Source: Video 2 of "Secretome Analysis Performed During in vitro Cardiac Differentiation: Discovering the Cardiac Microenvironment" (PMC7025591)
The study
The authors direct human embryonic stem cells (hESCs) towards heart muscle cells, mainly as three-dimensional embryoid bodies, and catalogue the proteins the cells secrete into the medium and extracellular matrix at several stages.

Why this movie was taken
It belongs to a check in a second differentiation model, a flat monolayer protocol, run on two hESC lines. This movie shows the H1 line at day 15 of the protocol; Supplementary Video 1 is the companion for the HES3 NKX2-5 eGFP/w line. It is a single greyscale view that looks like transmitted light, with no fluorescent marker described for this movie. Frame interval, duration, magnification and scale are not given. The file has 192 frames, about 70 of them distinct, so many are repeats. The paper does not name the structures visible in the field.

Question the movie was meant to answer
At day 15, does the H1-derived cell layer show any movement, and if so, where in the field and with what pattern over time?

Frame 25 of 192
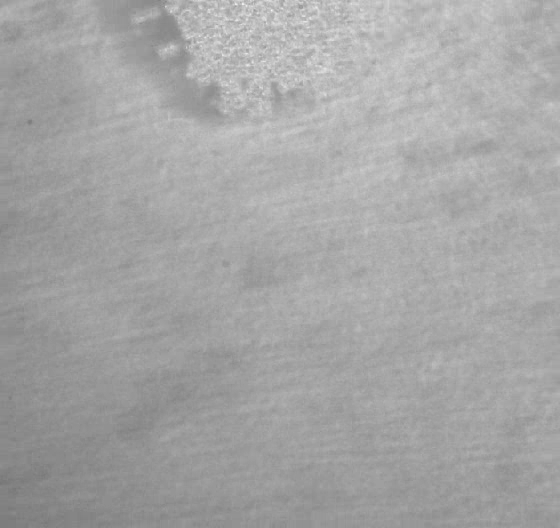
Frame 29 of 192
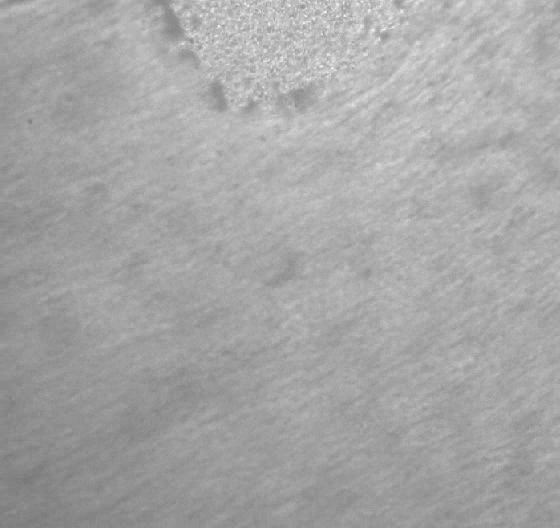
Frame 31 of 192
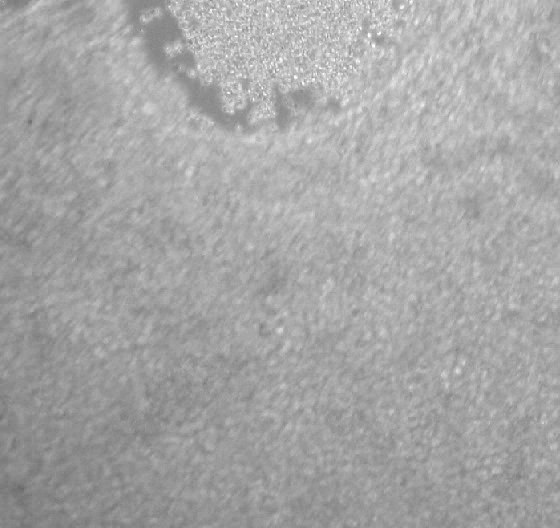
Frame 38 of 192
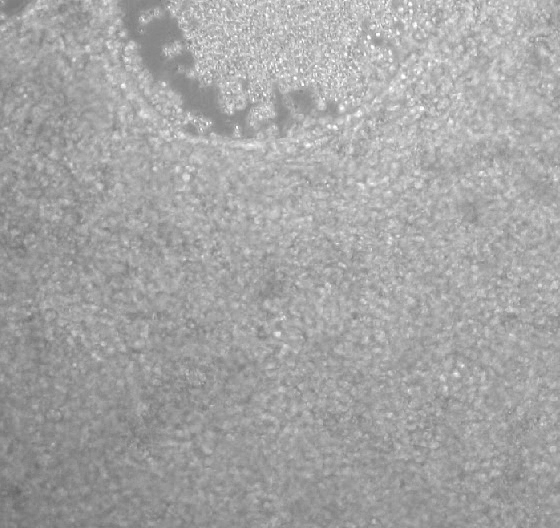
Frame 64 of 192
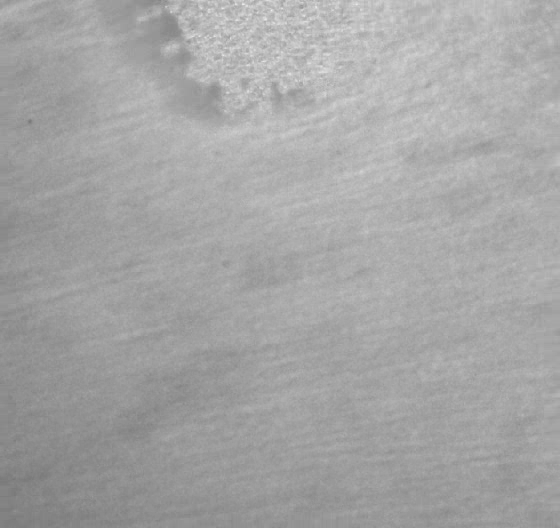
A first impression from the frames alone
Every beat opens with a stroke in the opposite direction, then follows a non-retraced loop. Seen: in each of five beats the layer first pulls away from the granular patch and widens the gap. It then reverses into a larger stroke over the gap and recoils along a steeper axis. Blur direction turns in the same order each time, so outward and return paths differ. Established: in cardiac tissue an early-activated region can shorten and stretch a later one, which then pulls back. Inference: at least two mechanically coupled contractile regions, probably one on the gap's outer side and a stronger or later one elsewhere, are activated or reach peak force at different times in a fixed order. A 15-day flat culture would then already have organised mechanical dyssynchrony. Uneven stiffness or anchorage could turn the path, but explains the initial reversal less easily.

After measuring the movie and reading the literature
Beating heart-cell sheet swings left, then right
In all five filmed beats of one sheet of stem-cell-derived heart cells, the sheet is first dragged left almost as one piece and then swings back past its resting place while shortening, as if different parts pull hardest at different times.

The cause could not be tested: there is no calcium or voltage signal, no pacing, no view of the whole sheet, and no time or length scale. What follows concerns one field of one H1 culture.

A heart-cell sheet that contracted all at once would be expected to pull along one line and relax back along it. The first reader said this sheet opens each beat with a stroke in the opposite direction and follows a loop. That is correct in 5 of 5 beats. The fast part is smeared inside single exposures, but the smear records the path. Deconvolving each blurred image by the sharp resting image before it gives the track: about 21 px left, up by about 11 px, across to about (+21,-20), then a curved, steeper recoil and a slow return. Synthetic blurs of known shape come back correctly. The granular patch moves at most 2 px meanwhile, so neither stage nor plate moved. One correction: the first stroke shifts the whole field, and widens the gap only on its left and lower-left rim.

At the left turning point, measurable in three beats, the field has moved some 20 px but shortened in x by only 0.5-1.3%: it is mostly being towed. At the right turning point it has shortened by 3.8-4.5% in x in 5 of 5 beats, in both halves of the field, and lengthened by about 2.4% in y. Passive rebound would not be expected to overshoot further and add shortening. The best reading is that tissue beyond the left edge pulls hardest first, and that the field and/or tissue to the upper right pulls hardest later. These regions are inferred, not seen.

One measurement speaks against the simplest version, a slow activation wave across the field. Onset is later on the right in all five beats, but by only about 0.03 exposure per 400 px, against about one exposure from onset to the return through x=0. Regions differing in strength, contraction time or adhesion are therefore at least as likely as conduction delay. Motion out of the focal plane may also bend the path.

Video 1, of the other line, shows staged motion, the right reversing while the left is still displaced, but no open loop and no secure resting position.

The source paper says only that contracting regions appear from day 10 and increase by day 15; Supplementary Figures 7 and 8 show the layer and its holes but no motion. Multiphasic contraction of such monolayers through mechanical interaction is established (PMC9299844), as is dependence of motion direction on activation site (PMC7511828) and the presence of phase-delayed centres (PMC5583397). What remains is a clean new example of a known kind, unusual in that the sheet slides freely yet is not a simple twitch.

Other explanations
1. Stage, plate or camera motion: excluded by the static patch (at most 2 px against 20-30 px, 5 of 5 beats).
2. Blur, codec or repeated-frame artefact: under 2%; five beats at different camera phases give one path, and synthetic controls behave.
3. Passive rebound alone: about 5%. It would not be expected to overshoot by more than the first stroke, or to add about 4% shortening in both halves of the field (5 of 5 beats). Not tested directly.
4. Near-simultaneous activation with regions differing in force, contraction time or adhesion (the kind of mechanism argued in PMC9299844): about 45%; a sub-case of staggered force, favoured over conduction delay by the very small onset lag. Against it in part: that paper found multiphasic motion almost gone in detached sheets, whereas this sheet slides freely over the patch.
5. Conduction delay between an early left region and a later one: about 25%. For: the lag has the expected sign in 5 of 5 beats. Against: its size.
6. Out-of-plane motion or rotation of a loose sheet as the main cause of the curved path: about 15-20%. In-plane shear is small (about 1%), but one focal plane cannot exclude it.

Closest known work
Nearest: PMC9299844 (opened, passages read). hiPSC-CM monolayers on rigid plastic or glass show multiphasic contraction despite identical action potentials; modelled as stronger cells shortening and stretching neighbours, which then pull back. Same: multiphasic motion from mechanically interacting parts of a flat culture. Differs: patchy local heterogeneity, almost eliminated on detachment; here one coherent loop across the field in a layer that slides.
PMC7511828 (opened, passages read): motion vectors with field potentials in hiPSC-CM sheets; contraction starts at the pacing site, directions of contraction and relaxation depend on it, and a central region may be passively stretched. Close to the test the first reader proposed. Differs: iPSC cells aged 44-70 days; no opening counter-stroke in the passages read.
PMC5583397 (opened, passages read): separates contracting centres from passively moved tissue; phase-delayed centres and contractile waves become synchronous within days. Differs: no field-wide reversing loop in the passages read.
PMC6895104 (opened, passages read): strain, origins and mechanical propagation in beating CM tissue; no such reversal in the passages read.
Left as new: only the open loop itself, with near-rigid towing followed by shortening, in one sliding hESC-derived sheet.

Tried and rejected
Patch matching fails in the fast frames (NCC about 0.5) and was replaced by blur-kernel recovery. Regional timing from the zero-crossing of the reverse sweep is noisy and biased by regional amplitude. Mode-picking at the right turn in 29 and 179 was unreliable and was replaced by path-end picking. Path-end picking gave no usable strain where the path end is faint or the exposure misses the turn: 98 and 136 for the left turn; 25, 64 and 176 (still sweeping) and 104 and 142 (already recoiling; exx -2.2 and -0.7%) for the right turn. These are reported as unmeasured, not as support. Windows over the static patch were excluded from strain, and the onset lag was refitted away from it. The top-right lag of 0.05-0.1 exposure in a check was inflated; 0.03 per 400 px is the better value. Seconds and microns are not given and were not estimated.

